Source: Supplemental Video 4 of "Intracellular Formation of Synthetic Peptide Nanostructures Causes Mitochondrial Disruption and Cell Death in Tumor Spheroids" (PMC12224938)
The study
The authors treat cultured human MDA-MB-231 triple-negative breast cancer cells and tumor spheroids with TAT-tagged iso-peptides (1a:1b, 5:1), designed to enter cells and be converted by glutathione into self-assembling peptides. They examine the effects on cells.

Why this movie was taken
It belongs to the live imaging of mitochondria. Cells were pre-stained with the mitochondrial dye MitoTracker DeepRed and given 50 µM 1a:1b; the dye's fluorescence lifetime was recorded by confocal microscopy during treatment. Single panel, magenta and green on black. The colours are not explained; most likely they separate shorter- and longer-lifetime signals of the same dye, but which is which is not stated, and green could instead be the Coumarin 343-labelled peptide. The match to the lifetime recording is likely, not certain. The printed clock, read as h:min:s, runs from 0 to about 2 h 18 min. When peptide was added is not stated. The scale bar is unlabelled.

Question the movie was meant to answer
Does the mitochondrial dye signal, including its fluorescence lifetime, change during peptide treatment, and if so when and in which cells?

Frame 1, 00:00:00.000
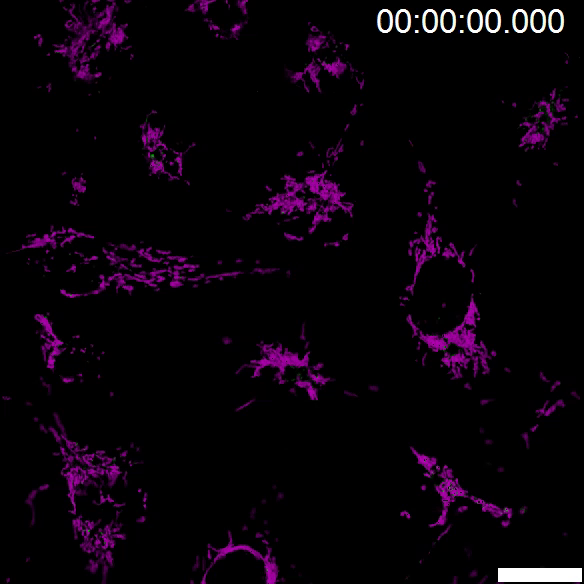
These are living MDA-MB-231 breast cancer cells seen only through their mitochondria. MitoTracker DeepRed is a cation drawn into mitochondria by the negative potential across their inner membrane, and it is partly held there by reaction with protein thiols. Its brightness therefore reflects mitochondrial mass and polarisation during loading, while its lifetime depends on the dye's surroundings, such as local packing, viscosity and self-quenching. The experiment asks whether those surroundings change as the TAT-tagged peptides enter, meet glutathione and assemble.

At the start, most cells hold well-loaded, thread-like mitochondria, which suggests the organelles were energised when stained. They crowd around unstained nuclei, most clearly in the cell with the large oval nucleus, and in the spindle-shaped cell they line up along a tapering extension, probably on microtubules, which carry mitochondria in most animal cells. Networks already differ between cells: some are dense and interconnected, others are short rods and dots, partly because one optical section cuts each cell at a different height.

Nearly all mitochondria share one signal class. The second class is limited to scattered specks, including small spots along the mitochondria of a branched cell. In a companion movie of an overlapping field on the same clock, the probable Coumarin 343 peptide channel is almost empty at this moment, so these specks are more likely another lifetime of the dye than peptide. This near-uniform state is the baseline.

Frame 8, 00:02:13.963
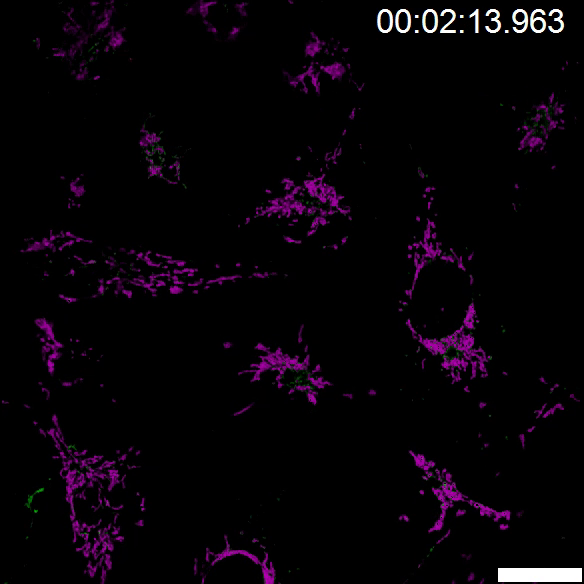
Peptide reaches the cells and a few mitochondria change signal class within about two minutes, while the networks keep their shape. In the overlapping companion movie, peptide particles that were almost absent at 0 cover over twenty times more area by 2 min 14 s, so peptide was probably added close to the start of the clock. The clearest switch here is a short, isolated curved strand beside the large lower-left cell: it starts in the majority class, has switched by about 1.5 min and stays switched. The companion shows that this strand lies in a thin cell process that is already gaining peptide particles and faint diffuse peptide. The strand carries MitoTracker before and after, so altered dye beside early peptide is the likely reading. Partial depolarisation could do this by letting dye spread out and relieving self-quenching: a related far-red mitochondrial dye lengthens its lifetime that way (PMC12700901). Here that is a guess.

Elsewhere, second-class specks gather within the perinuclear clusters of several cells. They are not steadily increasing: the cells at the upper left and upper right show them strongly by 44 s and much less at 2 min 14 s, while a small compact cell gains them as its main signal dims. Some of this is probably focus drift. Threads remain elongated and the spindle cell's aligned array persists, so there is no sign yet of wholesale fragmentation or swelling.

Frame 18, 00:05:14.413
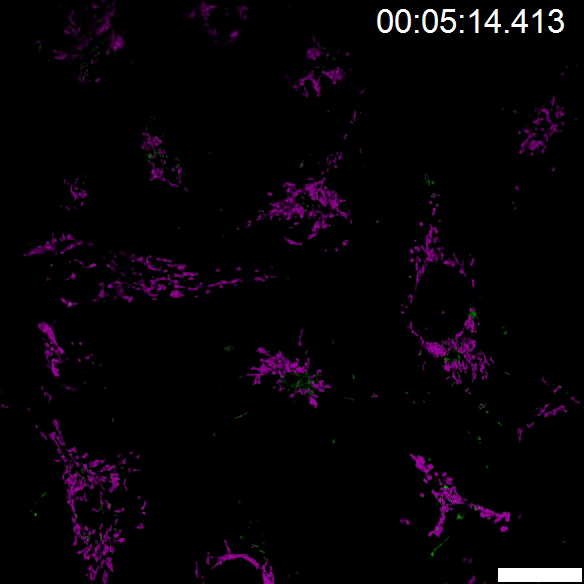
Mitochondria at the cell margins, and those lying apart from the networks, are switching class one by one, while the dense perinuclear networks mostly keep the original signal. The strand beneath the branched cell converts by about 3 min 44 s. The lone rod beside the central star-shaped cell dims, then converts by about 4.5 min, and a nearby round mitochondrion follows by 5 min 14 s. The strand that switched earliest has largely faded here, so conversion preceded signal loss.

Thin processes may go first because peptide fills them first. In the companion movie, the processes holding the first strand and the one beneath the branched cell are peptide-positive by 5 min 14 s, while the thick body of the large lower-left cell has little peptide and unconverted mitochondria. Depolarisation with the remaining dye less crowded would fit, but is a guess. Weak signal also makes lifetime assignment less reliable, so focus drift could mimic some conversions.

Second-class puncta persist between the mitochondria in the star-shaped cell's centre; they could be dye or peptide in endosomes or lysosomes. A small patch beside the large oval nucleus appears only at the end and needs confirmation. Threads remain elongated, so mitochondrial shape is not yet visibly affected.

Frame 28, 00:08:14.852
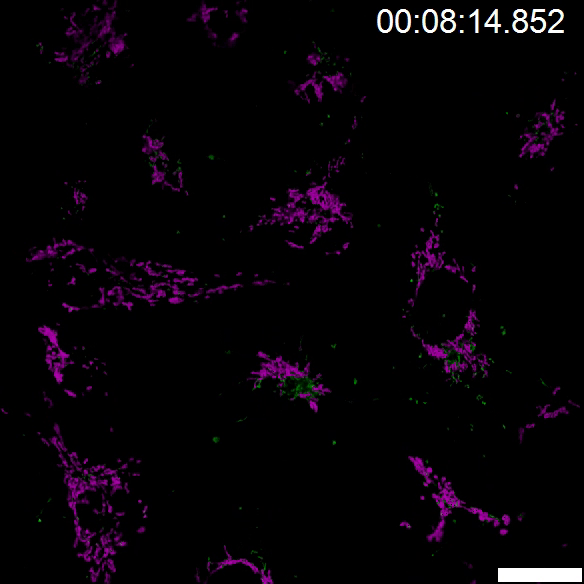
Second-class signal is building up inside some perinuclear networks, so the change is no longer mainly at the cell margins. It strengthens and broadens in the star-shaped cell's centre, and more puncta appear in the cluster below the large oval nucleus. The spindle cell and large lower-left cell hardly respond, which argues against a uniform drift in dye or detection. Peptide uptake already differs between cells: in the companion movie, the peptide signal around the nucleus of the lower-edge cell is about three times that in the large lower-left cell by 8 min. Glutathione and mitochondrial potential may also differ, but neither is measured.

Peripheral conversion continues: a thin mitochondrion near the right-hand cell fragment switches, while the converted rod and round mitochondrion near the star-shaped cell fade, repeating the conversion-then-loss sequence. Not every switch lasts. The patch beside the oval nucleus did not persist, and one arm of the branched cell shows second-class signal at 7.5 min but mostly not at 8.2 min, so focus or mitochondrial movement may contribute.

New round spots lying apart from the networks are probably peptide particles: where the companion field overlaps, such spots sit on bright peptide and also carry far-red signal. Second-class signal therefore has at least two sources, altered mitochondria and these particles. Mitochondria remain thread-like wherever they were before.

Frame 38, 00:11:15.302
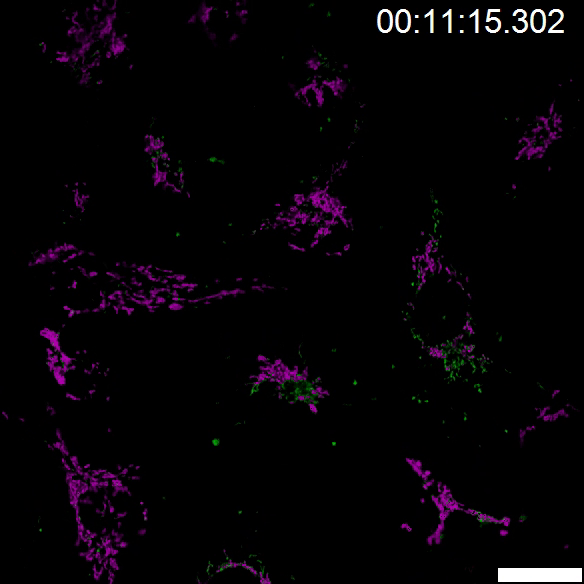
The cell with the large oval nucleus is now converting as a whole, not just in isolated mitochondria. The switch advances in its lower cluster and along its upper extension, and by 9 to 10 min it includes mitochondria hugging the lower-left nuclear edge. Mitochondria in the inner cluster and at the base of the extension hold the original signal longest. The rim switches in place while its original signal fades, which favours altered MitoTracker over arriving peptide. Loss of membrane potential spreading through the cell remains a plausible guess, though low signal could still bias the lifetime.

The cell at the lower edge follows, its perinuclear arc becoming mixed by 11 min. The star-shaped cell's centre has roughly plateaued, but a small loop at its margin switches. The spindle cell stays unconverted, so cells are responding on different schedules. In the oval-nucleus cell, converted mitochondria look thinner and more broken up; this may be early fragmentation, or only dim stretches dropping below detection.

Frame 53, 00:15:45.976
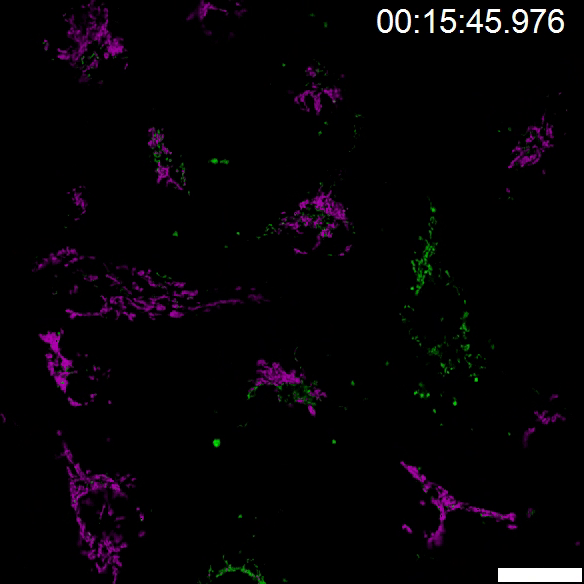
The cell with the large oval nucleus has finished converting: essentially none of its mitochondria keep the original signal. The rest of the nuclear rim and inner cluster switch between about 12.8 and 14.3 min, and the base of the extension follows by 15 min. That base stays bright in the new class, which weakens the idea that conversion is just an error from low signal. Near-complete switching within one cell suggests a shared cellular trigger, perhaps loss of membrane potential that frees or redistributes MitoTracker, though potential is not measured. Its lower cluster then thins to scattered dots, consistent with dye loss, fragmentation or both.

The lower-edge cell's perinuclear arc also becomes almost fully converted. Other cells lag: the cell above centre switches along its tapering side and then inside its network, and the spindle cell shows its first lasting conversion, a strand at its upper margin from about 14 min. The branched cell's arm again loses its second-class patch, so that signal is reversible or focus-dependent.

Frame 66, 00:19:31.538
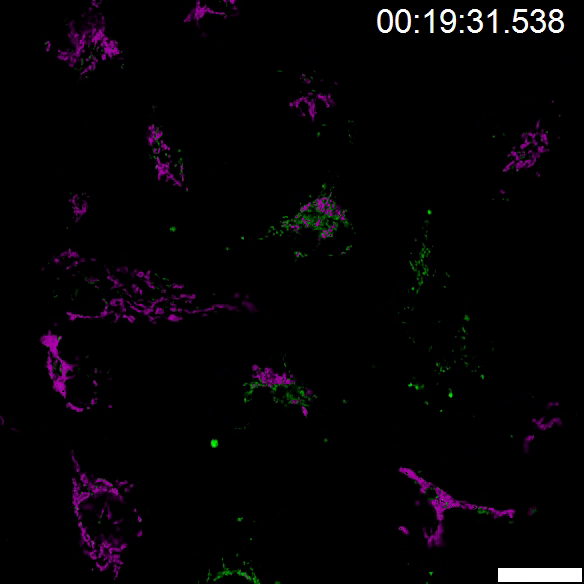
The cell above the centre is now going through the cell-wide switch, repeating what the oval-nucleus cell did several minutes earlier. Mitochondria on its tapering side and around the lower nuclear edge convert first, mainly by 18 min; the switch then spreads through the dense network, leaving original-signal islands at 19.5 min. Peripheral mitochondria leading the perinuclear core is now seen in two cells, so the trigger probably acts within each cell on its own schedule.

The oval-nucleus cell keeps losing signal, its extension and rim fading to sparse dots. The lower-edge cell suggests where such dye goes. Its converted arc stays visible here, but in the companion movie its cytosol fills with a diffuse far-red haze that was nearly absent at 11 min and is strong by 19.5 min. MitoTracker is therefore probably leaking from its mitochondria into the cytosol before the cell loses it, as depolarisation would allow, though potential is not measured.

The star-shaped cell remains split between a converted lower part and a slower upper cluster. In the still mostly unconverted spindle cell, some mitochondria look shorter, rounder or looped. Uncoupled mitochondria in other cells shorten into indented spheroids that look like rings within 10 min (PMC5762872), so this could be an early loss of potential, but focus could contribute.

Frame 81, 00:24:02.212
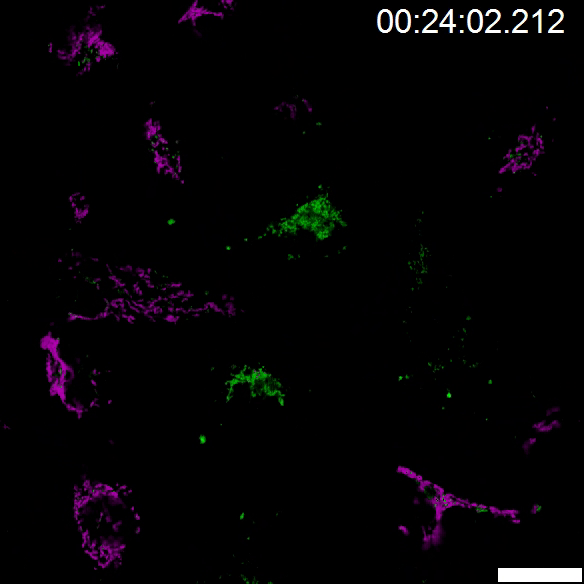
Two more cells have completed the switch. The cell above the centre loses its last original-signal islands by about 22.5 min. In the star-shaped cell, the upper cluster shrinks gradually until about 23 min, then is almost entirely converted by 24 min. Its mitochondria also draw together and shift away from neighbouring cells, which probably reflects the cell contracting or moving.

Both networks remain bright as they convert, so the switch precedes major dye loss and is hard to blame on weak signal. Loss of membrane potential remains a good guess, and haze between the mitochondria above the centre is probably released dye, like the haze in the lower-edge cell. That cell's arc is now mostly gone here. The cell has not moved away: in the companion movie it stays in place while its mitochondria dim, its cytosolic far-red haze begins to fall and peptide remains in its body. The dye is therefore being lost from the cell, not just from this view, though the companion still shows fainter mitochondria that this display no longer does.

The spindle cell remains largely unconverted, but mitochondria at its tapering tip pull back, perhaps as the extension retracts. The small cell above the converted one dims without widespread switching; focus could explain that.

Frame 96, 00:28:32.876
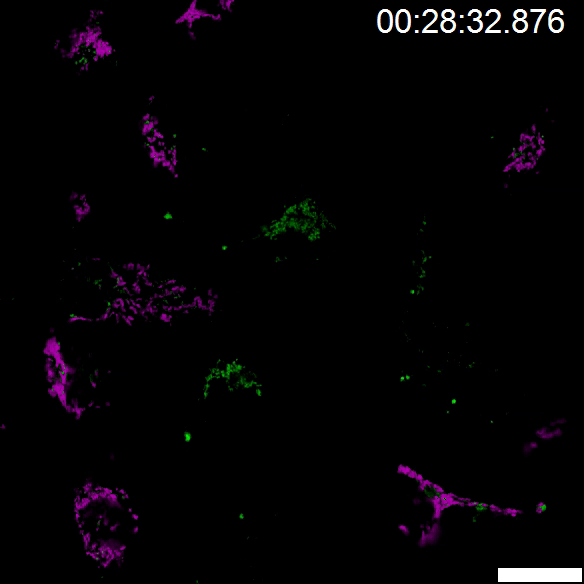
The two most recently converted cells are now losing signal, so dye loss again follows the switch. The cell above the centre loses nearly 60% of its second-class signal between 24 and 28.5 min and the star-shaped cell about half, having lost its last original-signal mitochondria by about 26 min. Unconverted cells in the same field fade much less: the spindle and large lower-left cells lose about 15%, and some lose almost nothing. Bleaching or focus may account for that slow fade, but not for the fast loss, which favours MitoTracker leaving depolarised mitochondria, though potential is not measured. The oval-nucleus cell has only faint dots left. Compact round puncta outlast these networks; where the companion movie overlaps, such puncta sit on peptide, so they are probably peptide particles that hold some dye.

The spindle cell's tip keeps withdrawing toward its body, supporting retraction. Second-class specks gather at its opposite, broad end by 28.5 min, perhaps the start of its own margin-first conversion. The star-shaped cell's network keeps moving toward the spindle cell's side, with a nearby punctum moving the same way, consistent with whole-cell movement or contraction. The small dim cell above has vanished without visibly switching, perhaps out of focus.

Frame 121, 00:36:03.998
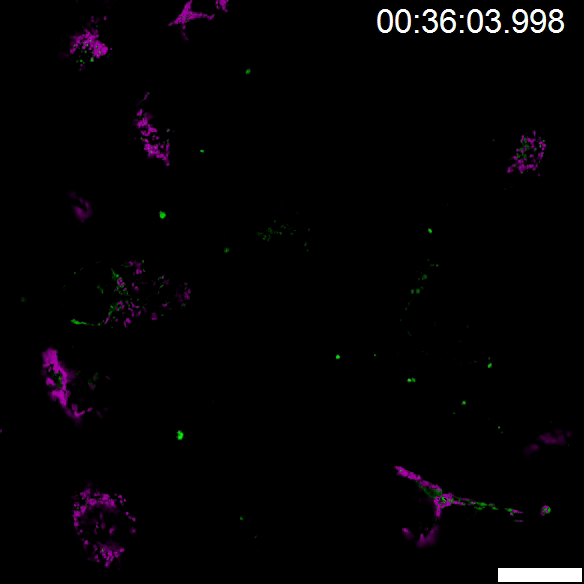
The spindle cell is now going through its own switch, starting at its broad end as the earlier specks suggested. The strand along that margin converts in place between about 30 and 32 min, then mitochondria deeper in the network follow, leaving a mixed core at 36 min. Its opposite tip still withdraws without converting first, so "margin-first" holds on only one side. The network also breaks into shorter pieces while dimming, consistent with fragmentation, dye loss or both.

Loss after conversion differs in pace. The star-shaped cell fades sharply between about 29 and 31 min and is gone by 34 min, whereas the cell above the centre dims more gradually to faint dots. The abrupt loss probably reflects collapsing mitochondrial retention of MitoTracker, though leaving the focal plane is possible.

The branched cell's right arm, previously reversible, now converts along most of its length and holds. Its other arm and the large lower-left cell largely keep the original signal. In the cell midway down the left side, a few mitochondria across a nucleus-sized gap from its main network become wrapped in hazy second-class signal, a small local conversion in an otherwise unconverted cell. New bright puncta appear away from visible networks, perhaps drifting peptide particles.

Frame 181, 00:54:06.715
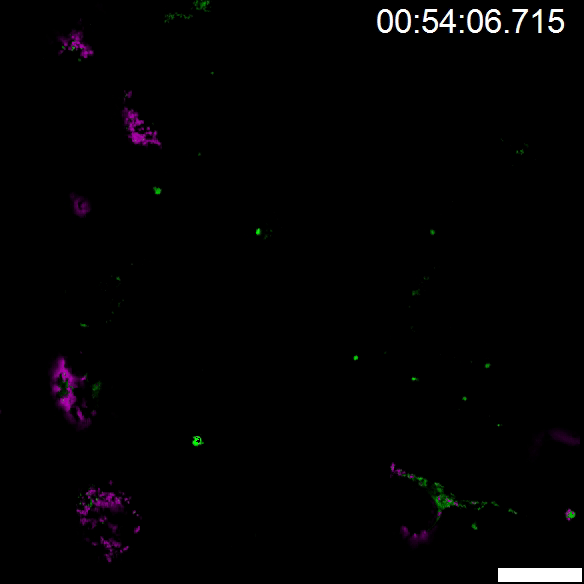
The spindle cell has completed its switch and then lost nearly all its signal. Conversion crosses from the broad end, leaving only a few original-signal islands near the tapering tip at 39 min and essentially none by 42; the network then thins to scattered dots. The first strand to convert outlasts most others, so dye loss does not simply follow conversion order.

In the branched cell, conversion extends from the right arm into the body by about 48 min, then partway along the upper arm, whose tip lags. "Margin-first" was therefore too general: the switch can start on one side and cross the cell. In the companion movie, this cell's converted mitochondria lie in regions with about twice the peptide signal of its unconverted ones, so local peptide load may set the order, though dye and peptide both follow cell thickness.

The upper-right cell converts by 48 min and nearly vanishes by 54, whereas the top-edge cell converts between 42 and 48 min and remains visible. Several left-side cells keep their original signal class, so no uniform effect of light or staining forces the switch by itself. A compact punctum brightens where the cell above the centre faded, possibly a dye-containing vesicle or peptide particle.

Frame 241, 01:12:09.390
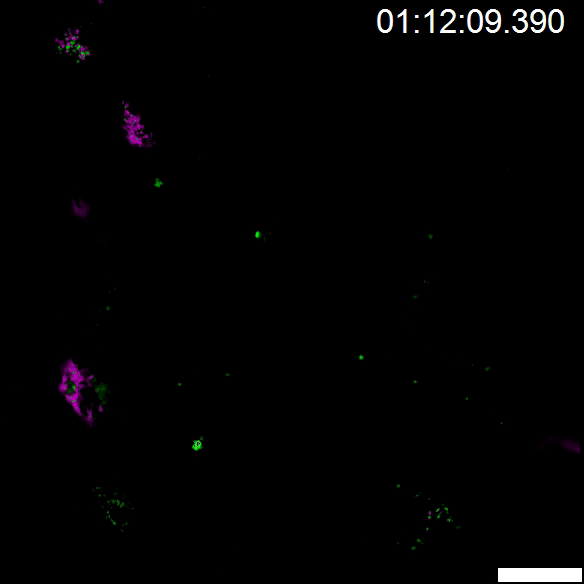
The large lower-left cell, one of the longest holdouts, has now switched and lost most of its dye. Second-class spots increase among its mitochondria from about 57 min, and the rest convert quickly between 63 and 66 min. The companion movie shows its MitoTracker brightening by about 40% between 60 and 66 min, as expected if dye is relieved of self-quenching when potential falls, although refocusing could contribute. Most of the signal then disappears between 69 and 72 min, leaving scattered dots. This cell had been filling with peptide for about an hour, so peptide entry does not trigger the switch at once; a slow accumulation or a failing defence, perhaps glutathione, may come first. Its MitoTracker had also faded by more than half before it switched, so not all its dimming follows conversion.

The branched cell's lagging upper tip and the lower mitochondrial arc convert by about 60 min, and its network then breaks into sparse puncta; by 72 min the companion shows the cell body rounded and its right arm drawn in. The cell nearest the upper-left corner is converting more gradually and is now mixed, while the top-edge cell has faded.

Two left-side cells stay bright and largely unconverted. The one midway down has some second-class signal inside and its hazy far-side patch, but neither has spread through its network.

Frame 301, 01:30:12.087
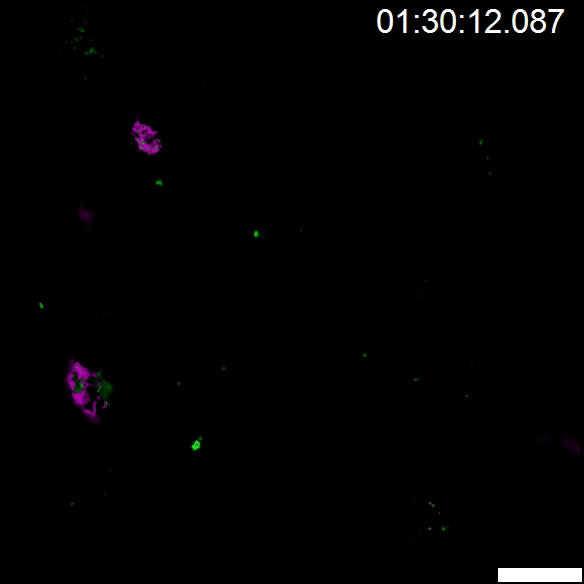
The cell nearest the upper-left corner has completed the switch and then lost most of its dye, as earlier responders did. Its remaining original-signal mitochondria convert between about 75 and 81 min, when the network looks brighter in the new class. It then thins from about 24 min past the hour to sparse dots at 90 min. Brightening before loss again fits MitoTracker being relieved of self-quenching as potential falls, then escaping. The large lower-left cell's leftover dots are mostly gone by 78 min.

The two left-side holdouts remain bright and mostly unconverted. The upper one's network draws into a compact oval, probably as the cell rounds or contracts, and gains a few second-class specks by 90 min. In the one midway down, the internal patch and far-side haze creep up only slightly, from about 11% to 17% of its signal.

Faint, blurred cells at the left and right edges keep the original class, so neither dimness nor defocus alone forces conversion. The brightest compact puncta also persist while mitochondria empty; the brightest one in the overlapping companion field is a peptide clump that also holds far-red dye.

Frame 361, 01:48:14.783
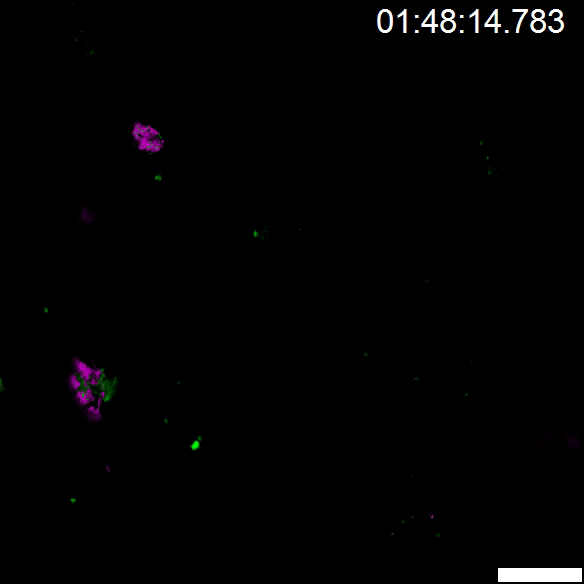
The two left-side holdouts keep mostly original-signal mitochondria for another 18 minutes, but the one midway down is moving slowly toward conversion. Second-class signal rises in that cell from about 17% of its total to 25–30%, as its internal patch enlarges unevenly and the far-side haze becomes more ragged and approaches the network. Its mitochondria also rearrange into clumps. Earlier responders went through most of their conversion in minutes once it became cell-wide, so this cell seems to be held short of that step. Greater mitochondrial reserve, lower peptide uptake or different glutathione handling could explain the delay. Low uptake has some support: the lower edge of this cell, the part visible in the companion movie, shows no peptide above background. In the upper holdout, second-class specks stay scattered through the compact network without spreading.

Emptied cells do not regain a network, so dye loss shows no recovery, although depleted dye could not report restored potential. In the companion, the emptied lower-left, branched and lower-edge cells are filled with peptide, while the few cells with little peptide keep MitoTracker. The blurred edge cells dim slightly without switching. Compact puncta persist but several fade, and they shift in different directions, suggesting mobile peptide particles.

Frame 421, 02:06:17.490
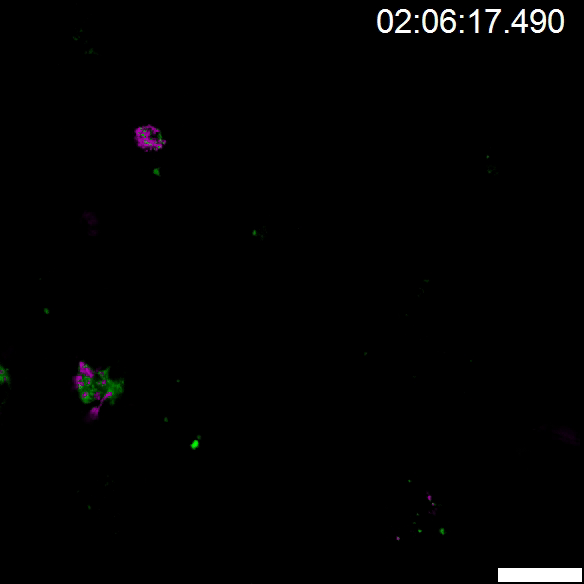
The holdout midway down the left side is now going through its cell-wide switch. Second-class signal grows slowly to about a third of its total by 2 h, with one flank still in the original class. Conversion then crosses that flank between about 2 h and 2 h 6 min, taking the second class to nearly 60% and leaving islands along the outer margin and a strand running to a small basal clump. This late acceleration fits a threshold, perhaps failing glutathione or membrane-potential defence, though neither is measured. The haze is now continuous with the network. Because it formed around this cell's own far-side mitochondria, it is more likely an already converted part of this cell than separate peptide.

The upper holdout stays mostly unconverted, but its compact network opens into a ring around an unstained gap, possibly the nucleus or a vacuole, with second-class signal at one edge. At the left border, a partly visible cell shows growing second-class signal, while the blurred cell nearby does not switch. Emptied cells still show no recovery.

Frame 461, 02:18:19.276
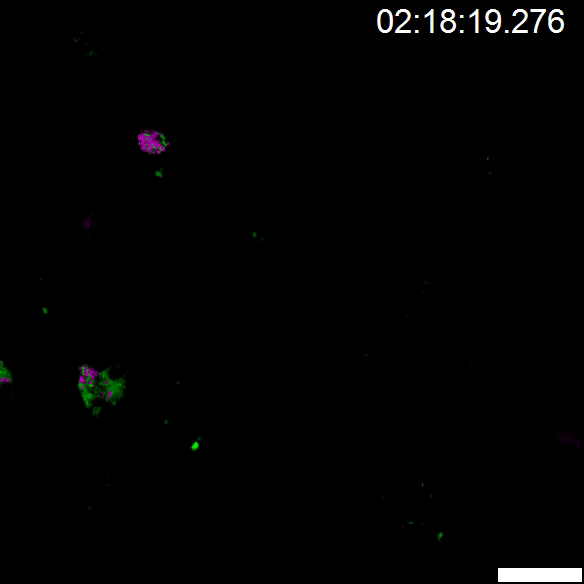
The holdout midway down the left side carries its switch nearly to completion but keeps an unconverted pocket as the recording ends. Its small basal clump, in the original class until about 2 h 12 min, converts in place within about two minutes. In the companion movie this clump carries no peptide above background before or after, although it keeps its MitoTracker. The second class there is therefore a change in the mitochondrial dye, not peptide signal, and mitochondria can switch without visible peptide beside them. Second-class signal peaks near 85% of the cell's total at about 2 h 14 min, then slips to about three quarters as some inner spots show the original class again, through movement, focus or partial reversal. The network stays visible, so the near-complete dye loss that followed conversion elsewhere has not happened here.

The upper holdout remains mostly original-class, with the second class at about a quarter of its signal. Its second-class strand stays along the edge beside the unstained gap, and the gap narrows, perhaps as the cell moves or rounds further. The left-border cell is mixed, with some original signal at its lower edge.

Emptied cells never recover. Across the movie, conversion precedes the final dye loss on cell-specific schedules, consistent with mitochondrial depolarisation, but without an untreated control this movie cannot prove that the peptide causes it.

